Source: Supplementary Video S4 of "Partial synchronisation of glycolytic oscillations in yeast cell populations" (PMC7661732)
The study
The authors let starved Saccharomyces carlsbergensis cells settle on a poly-D-lysine-coated coverslip, add KCN to block respiration and then glucose to start glycolysis, and record NADH autofluorescence cell by cell to study how the cells' oscillations relate to each other.

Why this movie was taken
It shows the analysis of one population at cell density 0.3% (251 cells, field 85 × 85 µm; map axes run to about 512, probably pixels). These are computed values, not raw fluorescence. Top row, maps at cell positions: filtered oscillation amplitude (-1 to 1), phase φi (0 to 2π), period Ti (20 to 70 s), relative order parameter Ri (0 to 1; 1 means in phase with the population mean phase Φ). Bottom row: map of phase shift φi - Φ, its histogram, frequency histogram (mHz), and cell phases on a unit circle (asterisks), where the line length is the population order parameter. The printed clock runs from 0 to 1000 s; 0 is oscillation onset, and glucose was added at -210 s. Data were binned at 2 s.

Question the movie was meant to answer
How do the cells' amplitudes, phases, periods and frequencies behave over time and space, relative to the population?

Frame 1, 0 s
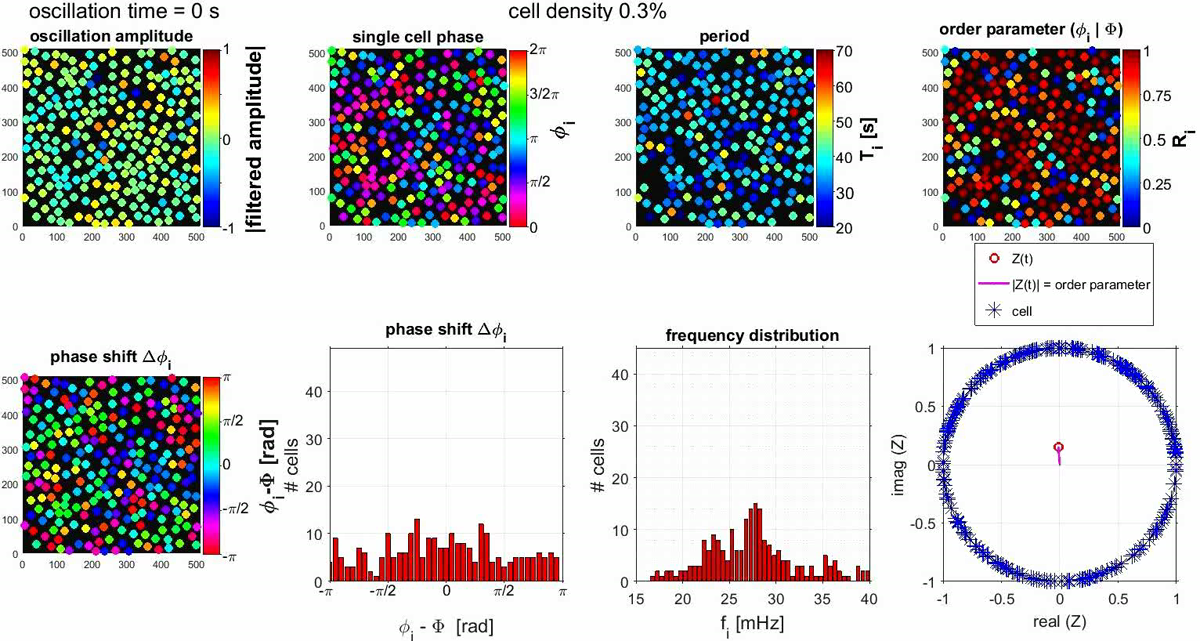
Each yeast cell here is its own glycolytic oscillator. Starved cells given glucose drive flux through phosphofructokinase, whose allosteric control by ATP, AMP and its own product makes the pathway surge and stall. NADH rises and falls with it, made by GAPDH and reoxidised largely by alcohol dehydrogenase. Cyanide stops the respiratory chain from consuming NADH and also traps some acetaldehyde. In dense yeast suspensions, acetaldehyde diffuses between cells and pulls their rhythms together; at 0.3% density, with cells fixed in place, the experiment probes whether such coupling can still align them or whether each keeps its own time.

At onset, 210 s after glucose, the cells are rhythmic but almost unsynchronised. Their phases surround the whole circle, the population order parameter is only about 0.15, and the phase-shift histogram is nearly flat. Neighbours often differ in phase, with no obvious domain or wave. Frequencies spread from about 17 to 40 mHz, most commonly near 28 mHz (a period of about 36 s) with a smaller cluster near 23 mHz, probably reflecting differences in enzyme content and glucose uptake. Filtered amplitudes are mostly small. Many cells score high Ri despite this scatter, so Ri alone does not show synchrony here.

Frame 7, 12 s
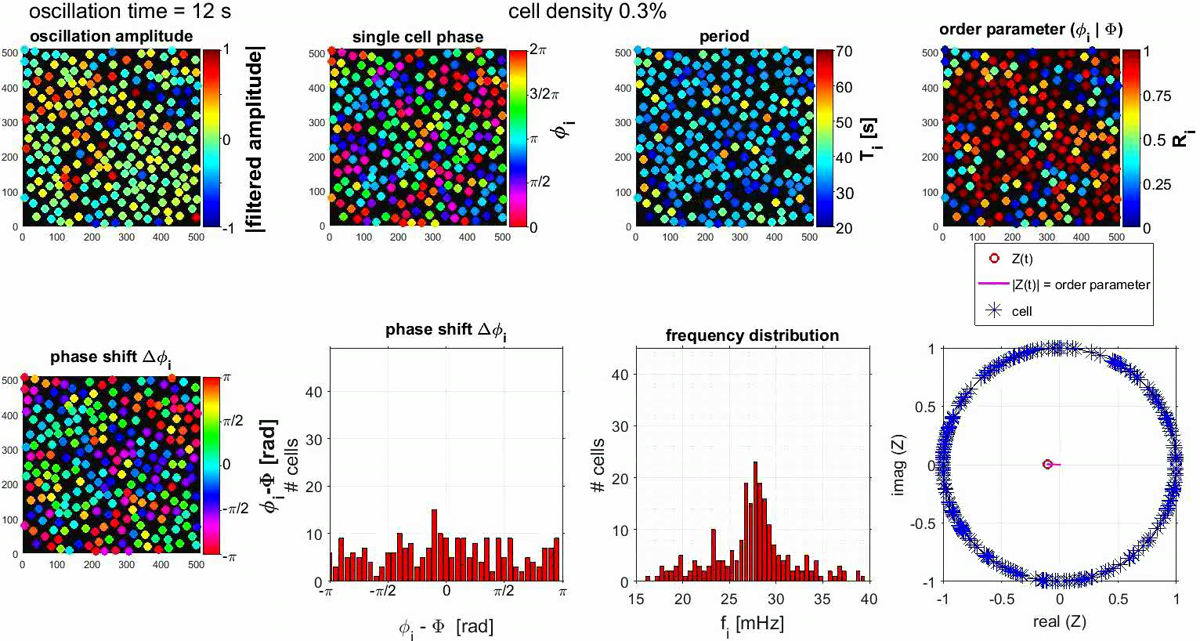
The cells' rhythms are converging on a similar pace, but they are not falling into step. The frequency peak near 28 mHz has grown from about 15 to 23 cells in its tallest bin as the broad shoulder at 22-26 mHz thinned, though slow and fast outliers remain. Glycolysis in individual cells is probably settling from the glucose transient towards sustained oscillation, with a similar period set by shared conditions. More cells now show clearly positive filtered amplitudes, consistent with swings growing in strength; estimates this close to the start of the record may also be steadying.

Phases still fill the circle, and the order parameter has slipped to about 0.1. The mean phase advanced only about a quarter turn in 12 s, whereas a 28 mHz cell would complete about a third, so this weak mean does not track a strong common rhythm. Matching frequency without matching phase gives no sign that acetaldehyde coupling is aligning the cells yet.

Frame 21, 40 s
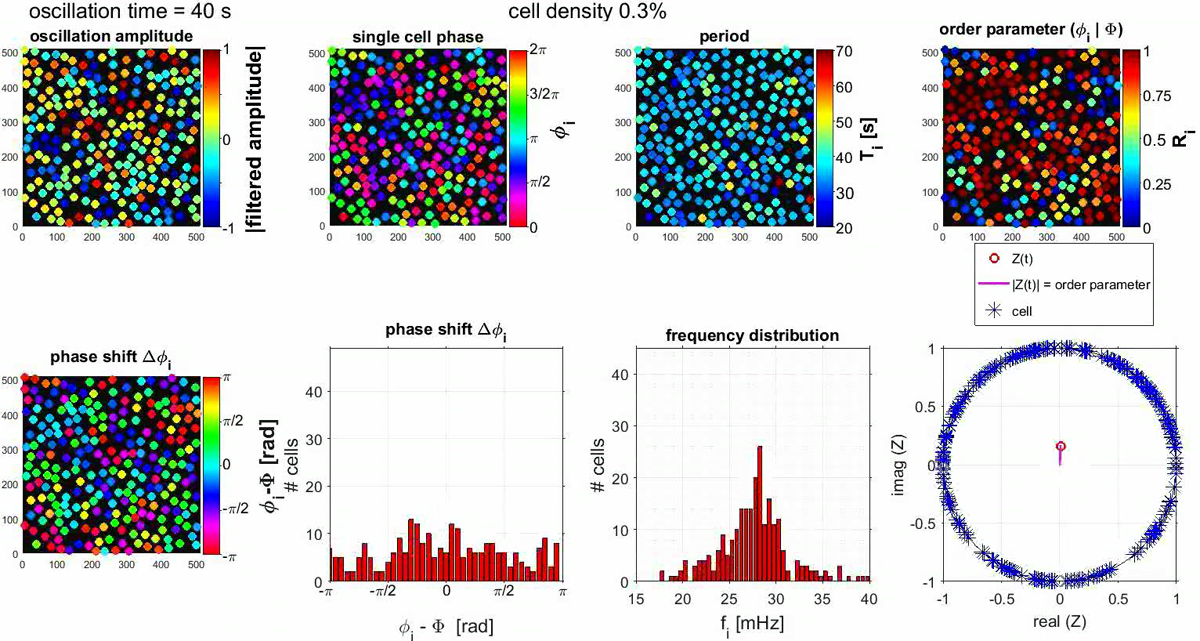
The cells now carry a faint collective glycolytic rhythm, although most of their phases remain scattered. The population mean phase advanced about three quarters of a turn in 28 s, or roughly 27 mHz, close to the cells' own frequency peak; this revises my earlier doubt that the mean tracks a common rhythm. The order parameter rose slightly, from about 0.1 to 0.16, more than the roughly 0.06 expected from 251 random phases, with a shallow excess of phase shifts within about π/2 of the mean.

The slowest outliers, below 17 mHz, have gone, and the separate 23 mHz cluster has merged into a shoulder, while the main peak stays near 28 mHz. Filtered amplitudes now spread further both above and below zero, as expected for stronger oscillations at different points in the cycle.

Weak acetaldehyde coupling could produce this slight bias, but so could a leftover phase bias from the shared glucose addition. No wave or large domain has formed, but cells within about 10 µm of each other are slightly more alike in phase than chance would give. Ri follows each cell's momentary phase offset from the mean and saturates near 1, so even random phases would put about 40% of cells above 0.8; its slow change shows that the offsets themselves change slowly.

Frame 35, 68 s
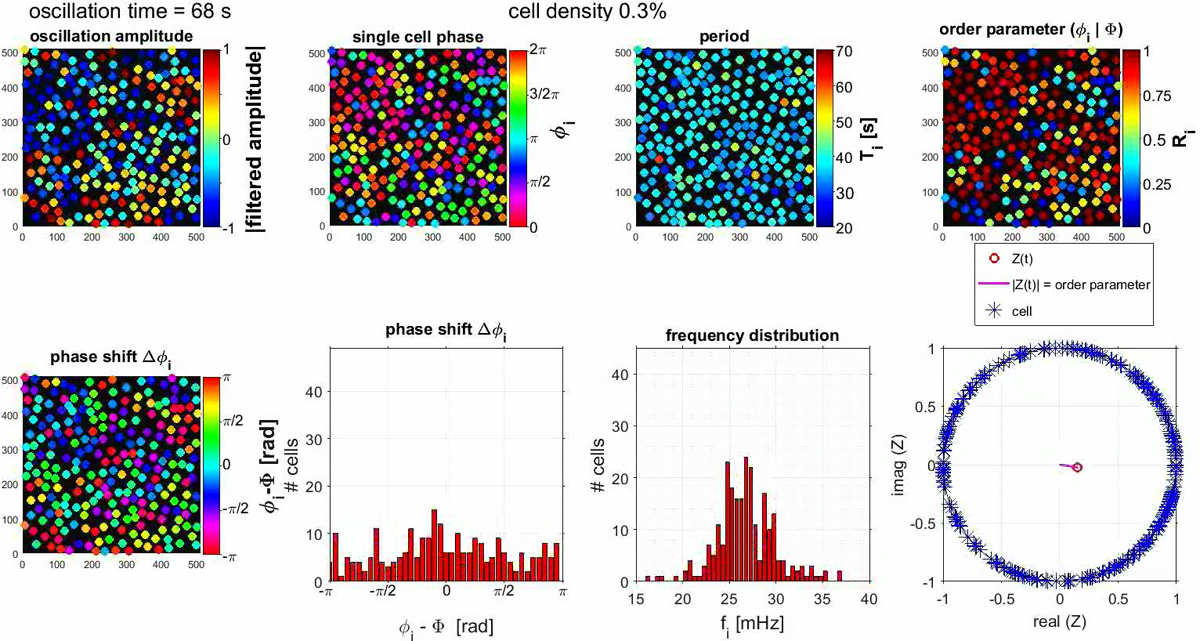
The cells' glycolytic cycles are slowing together while their phase relations hardly change. The bulk of the frequencies has drifted from about 28 mHz to 25-27 mHz, lengthening a typical period from about 36 to 38 s. The population mean phase again covered about three quarters of a turn in 28 s, at roughly 26 mHz. A shared drift across the field suggests a common cause, perhaps falling glycolytic flux or ATP turnover as the glucose transient fades, rather than a change in a few cells. A few cells again read 16-18 mHz, so the earlier loss of slow outliers was probably fluctuation in the estimate.

The weak collective rhythm persists: filtered NADH amplitudes were mostly positive near 50 s and lean negative now, about half a cycle later. Yet the order parameter stays near 0.15, and the phase-shift map is largely preserved, with neighbours still out of step. Any acetaldehyde coupling is not visibly pulling the cells closer in phase, so a leftover bias from glucose addition remains possible.

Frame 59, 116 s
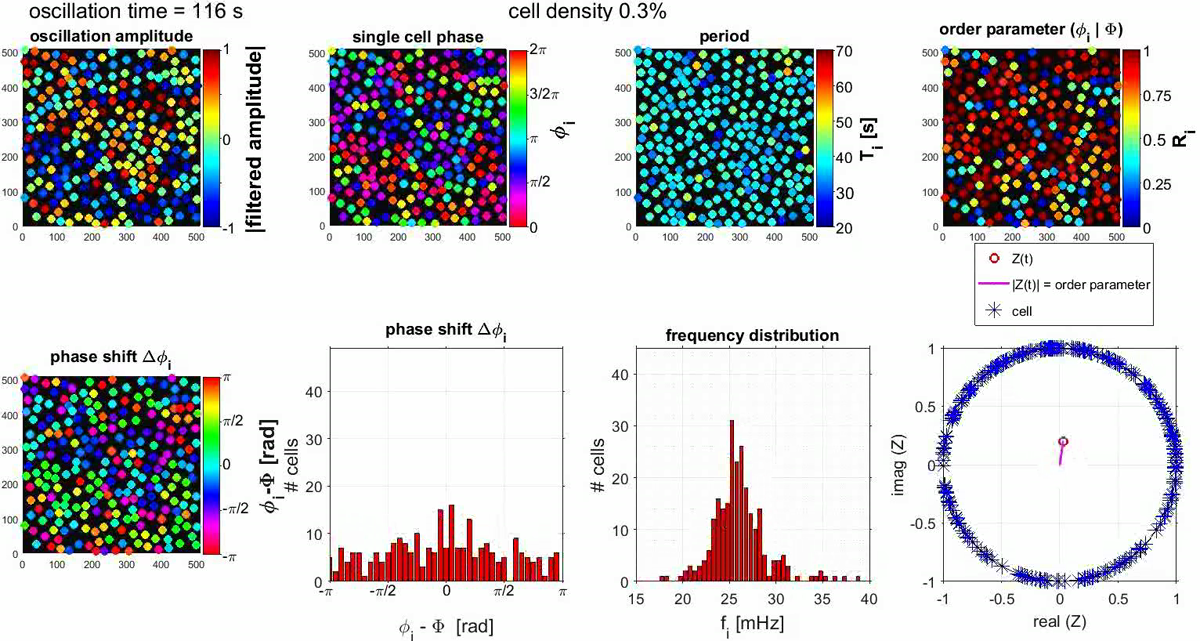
The cells are settling onto a more uniform glycolytic pace and may be starting to gain slight phase order. Their frequencies have gathered into one sharper peak at 25-26 mHz, a period of about 39 s, with the tallest bin rising from about 24 to 31 cells as the group near 29 mHz thinned. A few fast cells at 32-39 mHz remain apart. The mean phase advanced about one and a quarter turns in 48 s, or 26 mHz, so the collective rhythm still runs at the typical cell's pace.

The order parameter dipped to about 0.13, then reached about 0.2, with a small excess of cells near zero phase shift. Cells differing by 2-3 mHz should have slid roughly a quarter cycle or more apart since onset, eroding a leftover glucose bias. Its persistence therefore mildly favours weak acetaldehyde coupling, although the rise is small, and shared settling could also narrow frequencies. Most neighbours remain out of step and no wave crosses the field, but phase is weakly patchy: one corner has a local order near 0.4, running about a fifth to a quarter of a cycle ahead of the rest.

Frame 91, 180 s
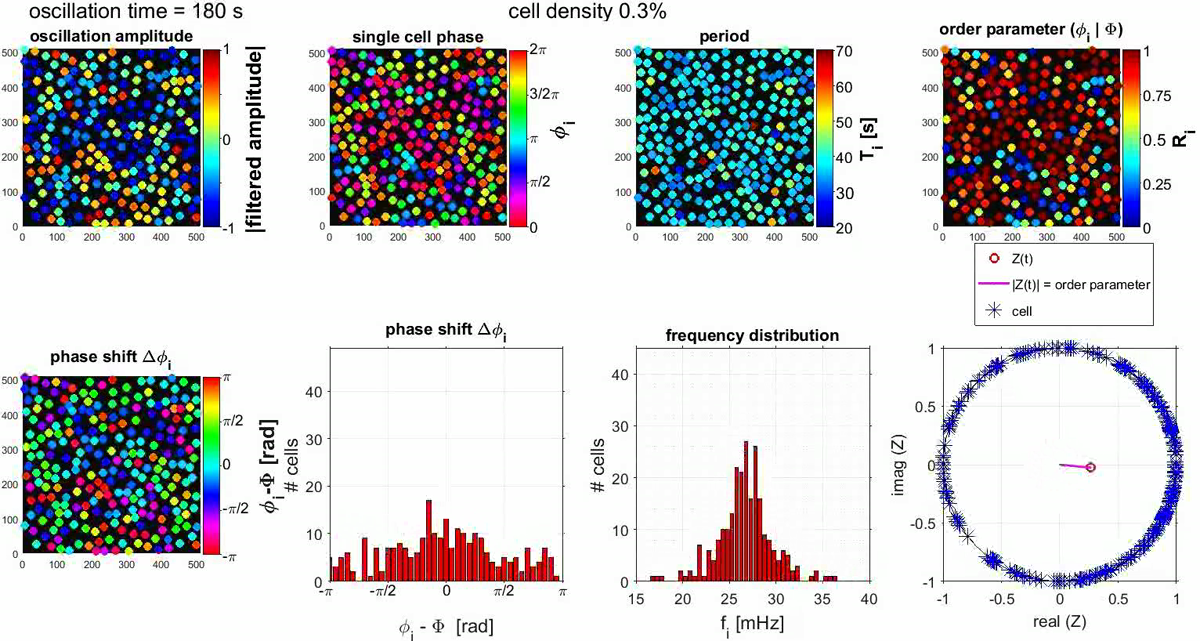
The yeast cells are beginning to pull into partial step, although most still keep their own phase. The order parameter dipped to about 0.15 near 138 s, then climbed steadily to 0.27, the highest so far. Phase shifts now form a broad hump around zero, with fewer cells in antiphase, and filtered NADH amplitudes lean negative as the mean phase nears 0.

The cells' frequencies did not narrow further: the sharp peak broadened and re-formed, so my earlier "more uniform pace" was largely fluctuation. Instead the peak shifted up to 26.5-28 mHz, a period near 37 s, and the mean advanced about 1.75 turns in 64 s, or 27 mHz. This reversal weakens my suggestion of steadily falling glycolytic flux.

Uncoupled cells with a spread of 3-4 mHz should drift apart, so rising order favours weak coupling, probably through acetaldehyde, over a fading glucose imprint; chance realignment remains possible. Neighbours still differ, with no wave or domain, as expected if the messenger mixes quickly across the field.

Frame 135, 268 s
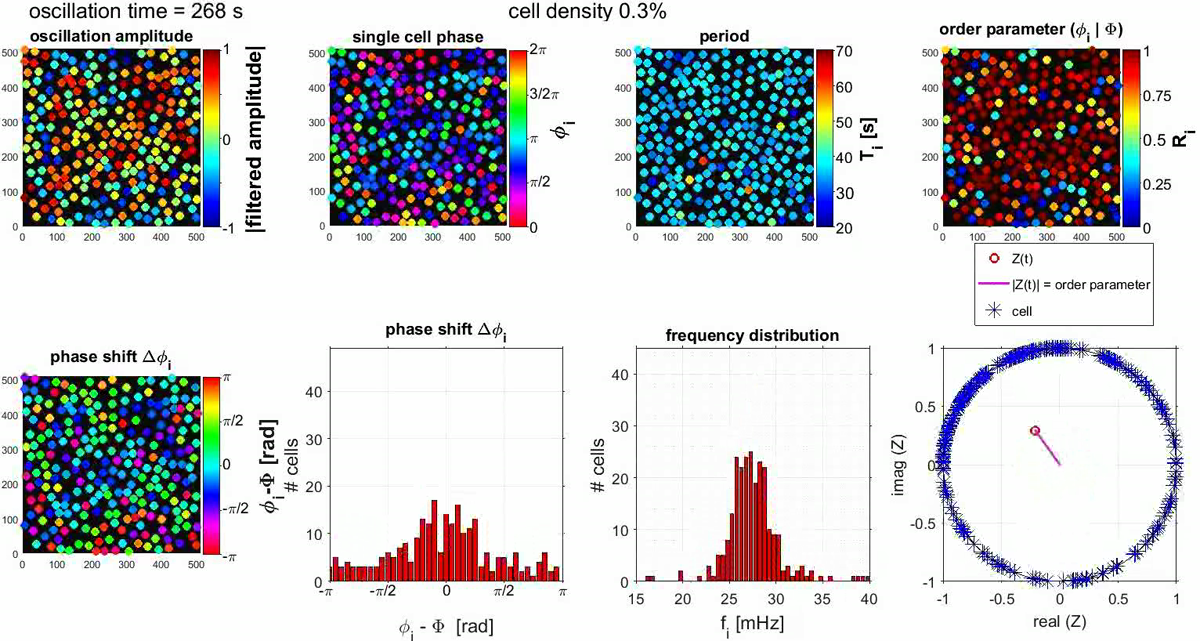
The cells are holding partial synchrony and strengthening it, so the population now has a clear but still minority-driven glycolytic rhythm. The order parameter rose from 0.27 to about 0.35 by 224 s and has stayed near there, through more than one further cycle, with the mean phase advancing about 2.4 turns in 88 s (27 mHz). Filtered NADH amplitudes across the field swing with it, leaning negative at 180 s and positive now. Yet each cell's own swing is past its peak, down from about 0.8 near 100 s to about 0.7, so the collective swing grows by alignment, not by stronger individual oscillation.

The slow shoulder at 20-24 mHz has largely emptied, while the main peak stays at 26-29 mHz and a few fast cells at 32-40 mHz persist. Its height rises and falls between about 25 and 40 cells, so peak sharpness alone is no measure of entrainment.

Sustained order makes chance realignment less likely. Coupling, probably by acetaldehyde, could be drawing in cells whose natural pace is close to the mean, leaving faster ones to drift. In-phase cells occur throughout the field but not quite at random: cells 10-20 µm apart are more alike than chance, and one half may be better ordered (about 0.44 against 0.28). No front spreads.

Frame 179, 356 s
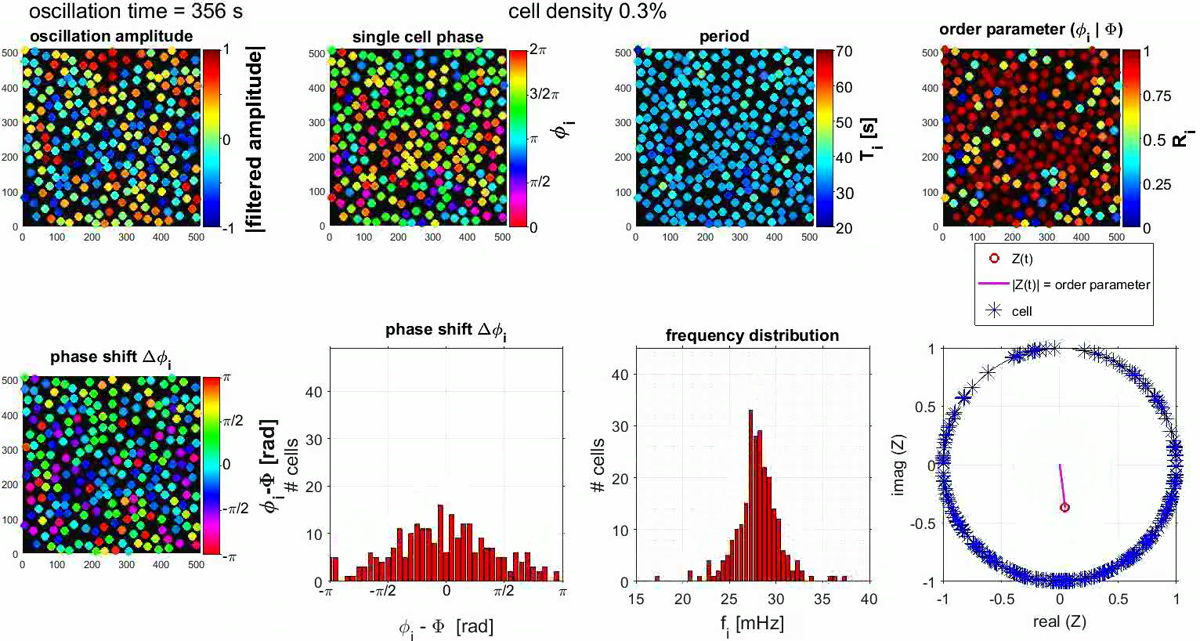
The yeast cells have reached a plateau of partial synchrony: the shared glycolytic rhythm persists but recruits few further cells. The order parameter edged from about 0.36 to 0.39 around 312-342 s and is about 0.37 now, while the mean phase made another 2.4 turns in 88 s (27.5 mHz) at a nearly even pace. Filtered NADH amplitudes peak across many cells as the mean nears π and dip near 0; now, between these, they are mixed.

Most frequencies lie within 26-30 mHz, enough that freely drifting cells should lose much of their order over this interval. Holding it therefore supports weak coupling, probably through acetaldehyde, balanced against differences in natural pace. The phase-shift hump has not narrowed, antiphase cells remain, and neighbours still differ, with no wave.

Cells reading above 33 mHz come and go, so the distinct fast, drifting group I suggested may partly reflect unsteady estimates.

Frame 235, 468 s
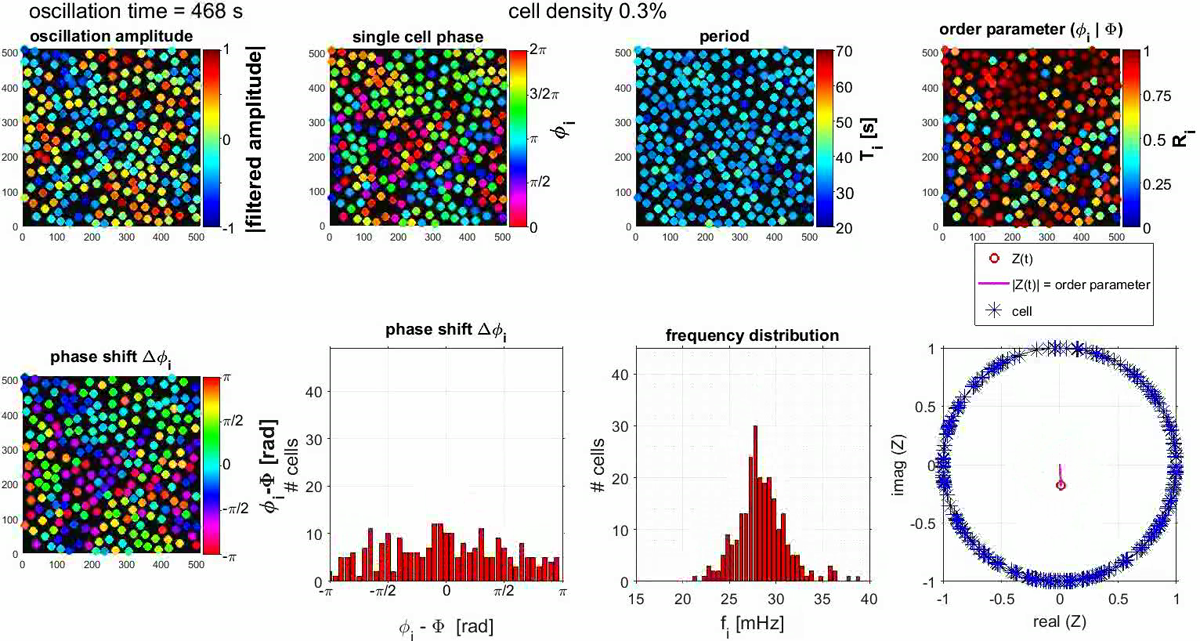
The yeast cells in one half of the field are falling out of step while those in the other half keep their shared rhythm, so the plateau I described was temporary. The population order parameter fell steadily from about 0.37 to 0.25 by 412 s, held near there until about 450 s, and is now about 0.18. Nearly all of the loss is local: order within one half dropped from about 0.3 to 0.05, close to random, but stayed at 0.40-0.46 in the other. The phase-shift hump has almost flattened, with many more cells near antiphase, and low Ri values gather in the half that lost order.

Every cell goes on oscillating, though individual NADH swings continue a slow decline, from about 0.66 to 0.57.

The mean phase made about three turns in 112 s (27 mHz), slightly below the cells' peak near 28 mHz, whose upper side has broadened towards 32 mHz. A 3-4 mHz difference would slide cells a third to nearly half a cycle apart over this time, so drift alone could explain the loss. Acetaldehyde coupling, if present, is too weak to hold the disordered half, whose cells also run slightly faster on average. No wave is visible.

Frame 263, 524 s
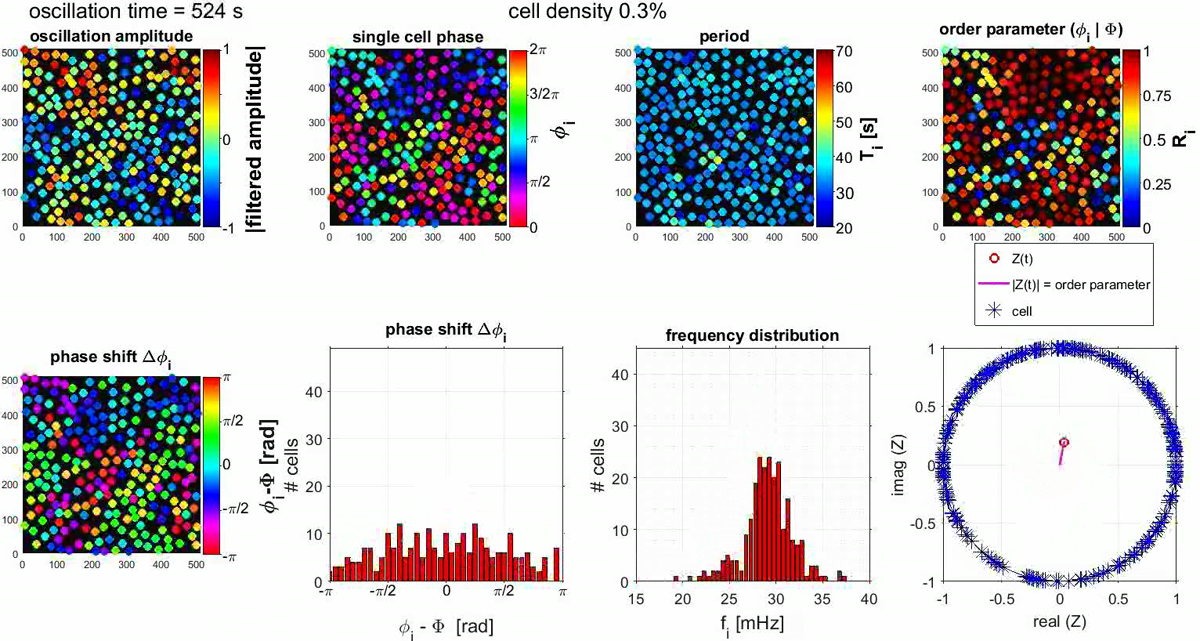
The yeast cells have stopped losing synchrony overall, and the order that remains is still regional. The order parameter stays between about 0.14 and 0.2, with the phase-shift histogram nearly flat, yet in the half of the field where Ri is still high, NADH amplitudes swing largely together: low near 478 s, high near 496 s and low again near 514 s. These cells carry the mean phase, while those in the other half are weaker or out of step, with many low Ri values; the faint rhythm of that half ran almost opposite near 500 s, which cancels much of the population signal.

The frequency peak has edged up from about 28 to 29 mHz, but the mean made only about 1.5 turns in 56 s (26 mHz), so it now trails the typical cell, consistent with many cells slipping past it.

Local acetaldehyde exchange could hold one neighbourhood together, as could regional differences in glucose or cyanide that give its cells similar paces. These maps cannot separate the two, and no travelling wave is evident.

